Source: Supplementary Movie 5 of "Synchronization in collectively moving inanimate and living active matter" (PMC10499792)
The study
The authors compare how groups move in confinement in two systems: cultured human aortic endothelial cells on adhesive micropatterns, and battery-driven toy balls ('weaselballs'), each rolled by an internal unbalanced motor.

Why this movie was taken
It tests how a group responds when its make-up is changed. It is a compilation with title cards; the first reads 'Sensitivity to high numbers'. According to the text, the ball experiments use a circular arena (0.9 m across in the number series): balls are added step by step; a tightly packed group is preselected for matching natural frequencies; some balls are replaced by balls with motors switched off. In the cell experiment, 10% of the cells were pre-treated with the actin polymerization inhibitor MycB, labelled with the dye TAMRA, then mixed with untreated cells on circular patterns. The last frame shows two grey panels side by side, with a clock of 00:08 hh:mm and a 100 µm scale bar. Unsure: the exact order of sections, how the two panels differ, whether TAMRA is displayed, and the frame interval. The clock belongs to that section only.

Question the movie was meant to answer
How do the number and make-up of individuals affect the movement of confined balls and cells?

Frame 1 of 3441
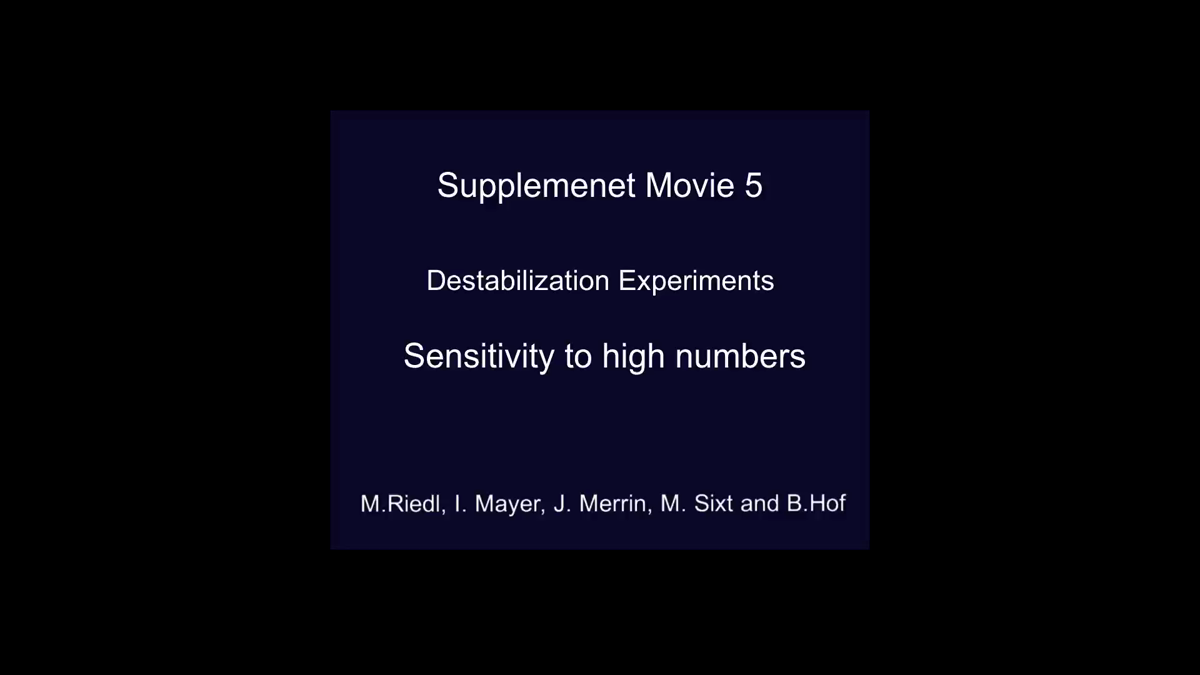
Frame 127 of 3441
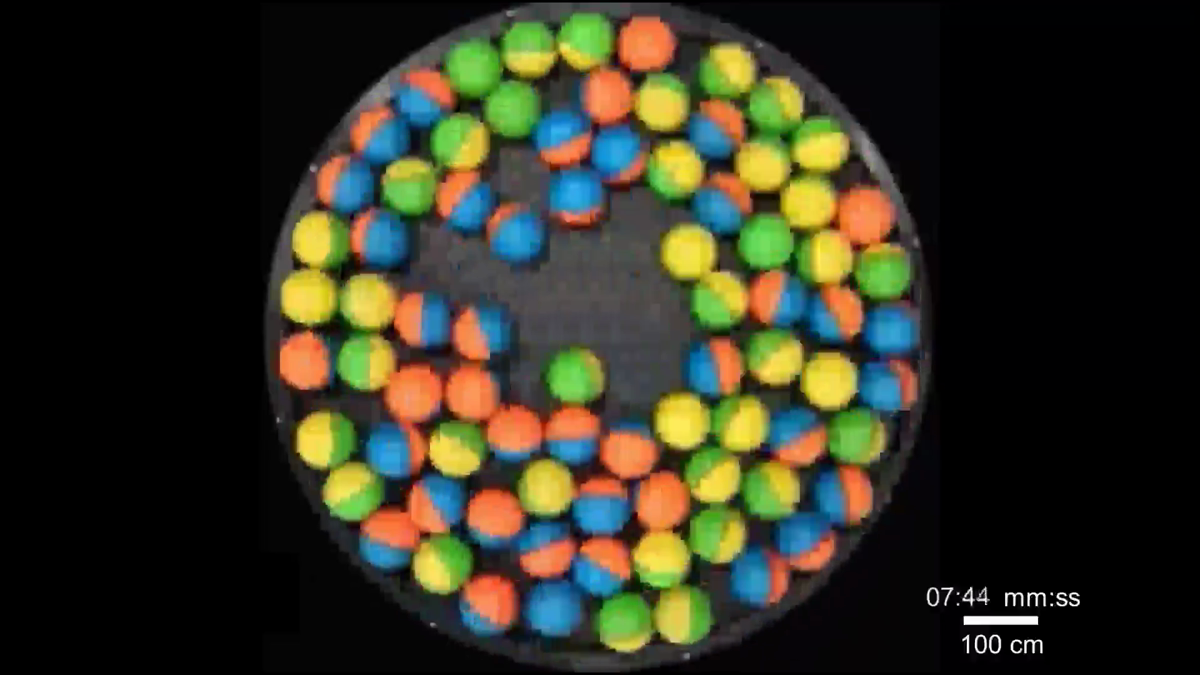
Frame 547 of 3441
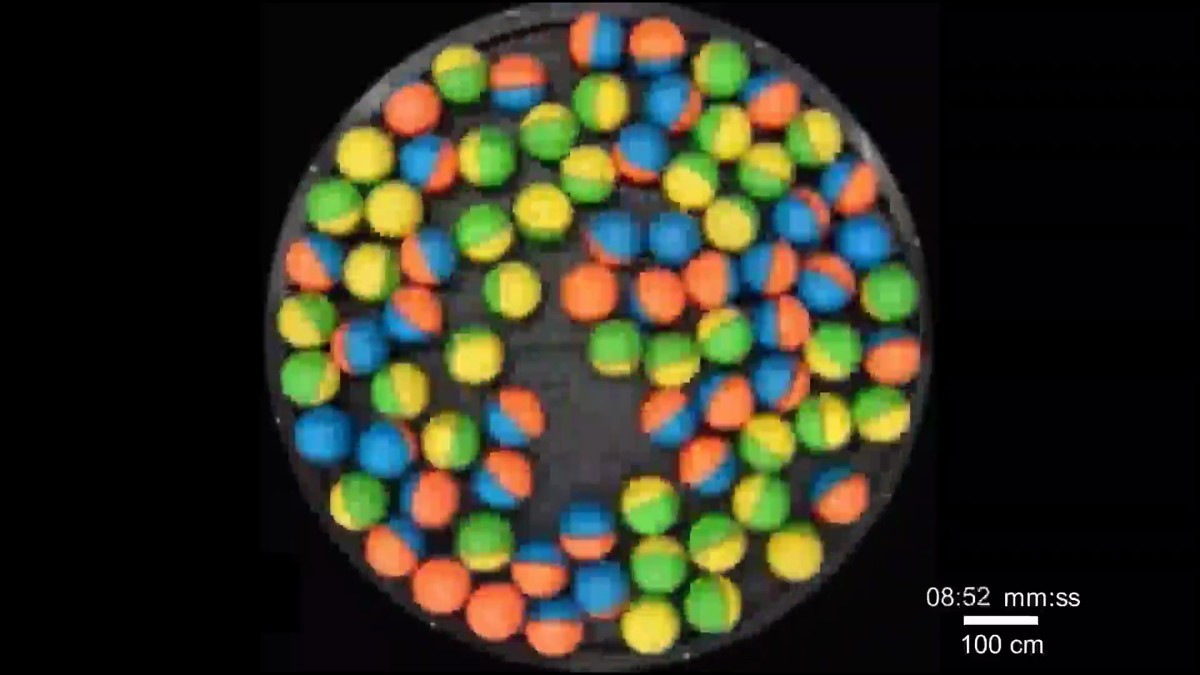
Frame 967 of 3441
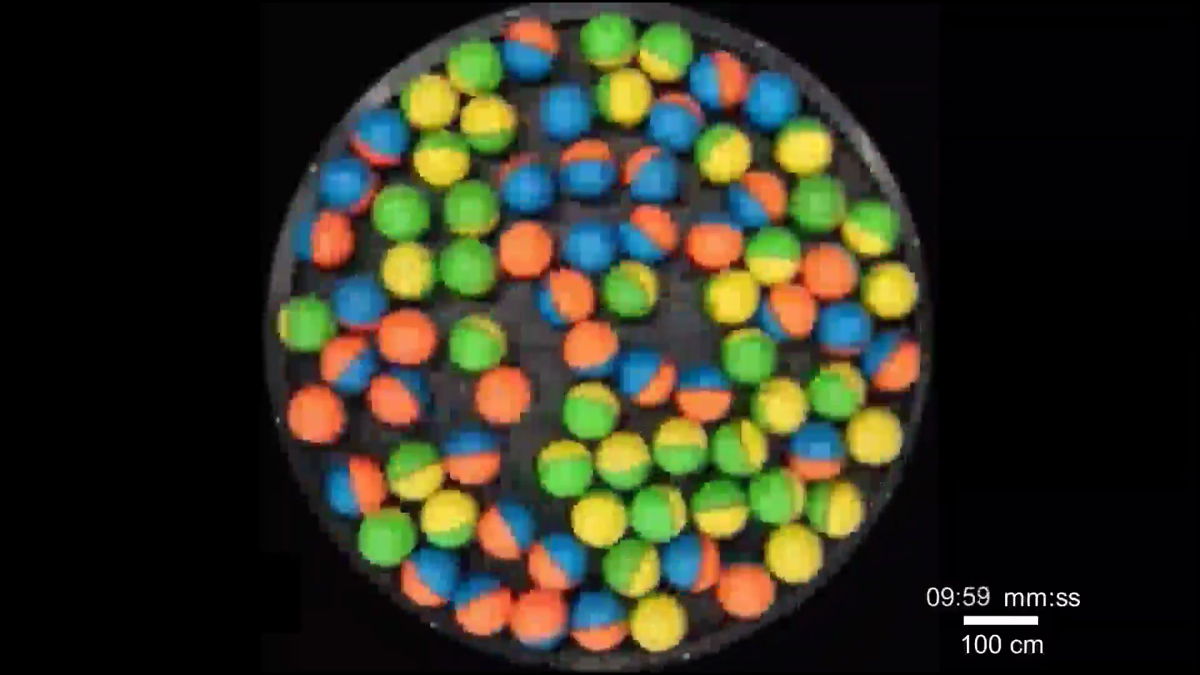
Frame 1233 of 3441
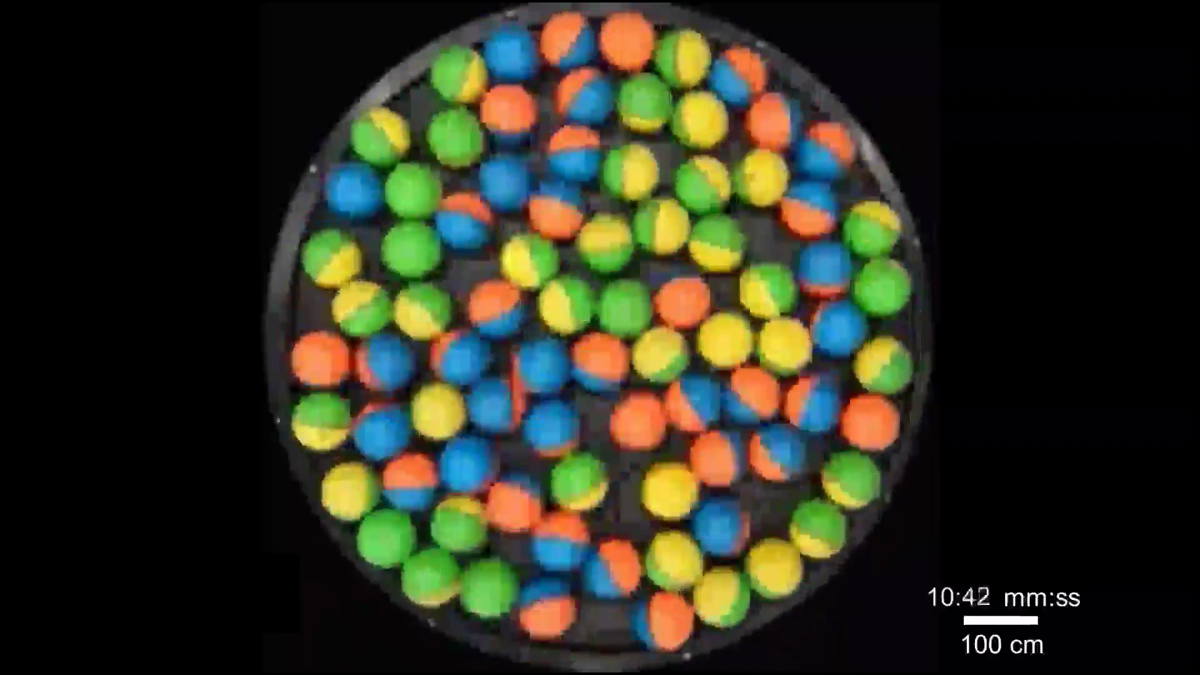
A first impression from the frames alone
Circulation collapses abruptly, nearly a minute after the last ball was added. Seen: the wall row turned counterclockwise at about 45° per second until 10:25, fell to about 17° per second at 10:26, and net rotation was near zero from 10:28 to 10:42. The last addition was at 09:30 to 09:31. The balls still jostle, so the motors have not stopped; what is lost is the common direction. Inference: near a critical number, circulation may be metastable, with a finite lifetime that ends in a chance blockage, rather than failing at a sharp number threshold. No untouched group was followed as long, and recovery after 14 s cannot be excluded.

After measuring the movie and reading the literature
Rolling balls' circling stalls long after last addition
In one run, a crowd of 82 rolling toy balls kept circling normally for about 54 seconds after the last ball was added and then stopped circling within about three seconds with no hand in view, so reaching the 'critical number' did not by itself set the moment of failure; why it failed then is untested.

What the interpretation needs cannot be tested here: repeated untouched runs at each number. There is one collapse, in one run.

The observation itself stands. I counted 80 balls, 81 after a hand at 08:22-08:23, and 82 after a hand at 09:31, with no later change. The wall row moved about 47 degrees per second counterclockwise until 10:25 and was near zero by about 10:29. All layers slowed together, and order fell from about 0.97 to a mean near 0.1. Tracked balls kept rolling. The arena rim did not shift.

The 82-ball group therefore made about seven untouched turns first, with no trend in order, speed, void or wall occupancy. One correction to the first reader: 81 balls were followed longer, 66 s, without failing. They had a brief slowdown near 08:50 that recovered.

A trendless wait, a quick collapse and a recovered dip are what a marginally stable state would show. But several results do not help that reading. If the risk of failure were the same at 80, 81 and 82, the single event would still fall in the 82 window with probability 0.34, and 66 quiet seconds at 81 has probability 0.29 at the 82 rate. The deepest earlier dip was at 81, and whether dips are commoner at 82 depends on the cut-off. The inactive-ball section also failed tens of seconds after its last visible addition, which fits chance but equally a delay of about a minute. In Movie 4, 73 balls ordered after about two minutes and stayed ordered for the remaining 40 s. The cause is untested: an arc of the wall row lagged at onset and the row was unusually full by some tolerances, both noticed afterwards. A weak motor is not excluded.

The paper reports the drop at 82 and non-recovery. Fig. 5a shows a short ordered lead at 82, and Fig. 3d,e already shows three balls losing order at fixed number. What remains new is small: the ordered stretch at 82 lasted about 54 s, far longer than the plotted lead, so the number alone did not set the time of failure in this run. Rotation lost at fixed number is known in fish schools, and chance clogging in active particles. The decisive test is many untouched repeats at 80-83 with motor phases recorded.

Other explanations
1. Deterministic slow loss of order at 82 (hidden motor phase drift, or about a minute needed for the added ball to act). For: only one wait at 82; the inactive-ball section also failed some 40-55 s after its last visible addition. Against: no trend; the 80-to-81 addition did not fail in 66 s. Motor phase is not visible. About 0.25. 
2. One motor or battery weakening at about 10:25. For: the paper warns about empty batteries, and 3 inactive of 73 break order in Fig. 5b. Against: wall step 45.9 deg at N=80 and 45.8 at N=82; the least mobile fully tracked ball still turns. 37 of 82 balls were not fully tracked, so not excluded. About 0.15. 
3. Outside disturbance. No hand in a kept frame, no rim shift; five of six frames unseen, and a knock that returns within a second would be missed. About 0.05. 
4. Sampling alias or splice. One dominant pattern shift before the stop, continuous clock, constant count. About 0.02. 
5. Sharp threshold with immediate failure at 82: contradicted by this one run. A threshold above which order is always lost eventually is not contradicted and overlaps with 1.

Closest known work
Nearest opened: PMC10499792 (source; passages, Figs 3 and 5): same run and same sudden collapse, and finite-lived order for three balls. Left as new: the wait of about 54 s at 82, and the recovered dip at 81. 
PMC3585391 (opened, passages): fish schools of 30-300 switch between milling, polarized and swarm states at fixed number; persistence measured against group size. Same: rotation lost at fixed number. Differs: larger groups mill longer; many repeats. 
PMC9262925 (opened, passages): active particles at a bottleneck, exponential burst sizes. Same: flow ended by chance blockage. Differs: bottleneck, temporary clogs; exponential statistics were measured there, not here. 
PMC11255308 (search result only, not opened): flocking of vibrated disks ceases above a packing fraction.

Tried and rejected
Gradual precursor (order, wall speed, void, wall count): none. Number-dependent hazard: not distinguishable, 0.34 and 0.29. More frequent dips at 82: threshold-dependent, deepest dip at 81. Wall saturation at 31 as trigger: tolerance-dependent and post hoc. Dead ball after the stop: none shown, incomplete tracks. Arena knock: no rim shift. Finer onset: intermediate frames unavailable. Peaks of 50-53 deg about every five kept frames recur through the run, probably frame-rate conversion. Searches for a weaselball lifetime study or similar: none in the titles and openings returned.

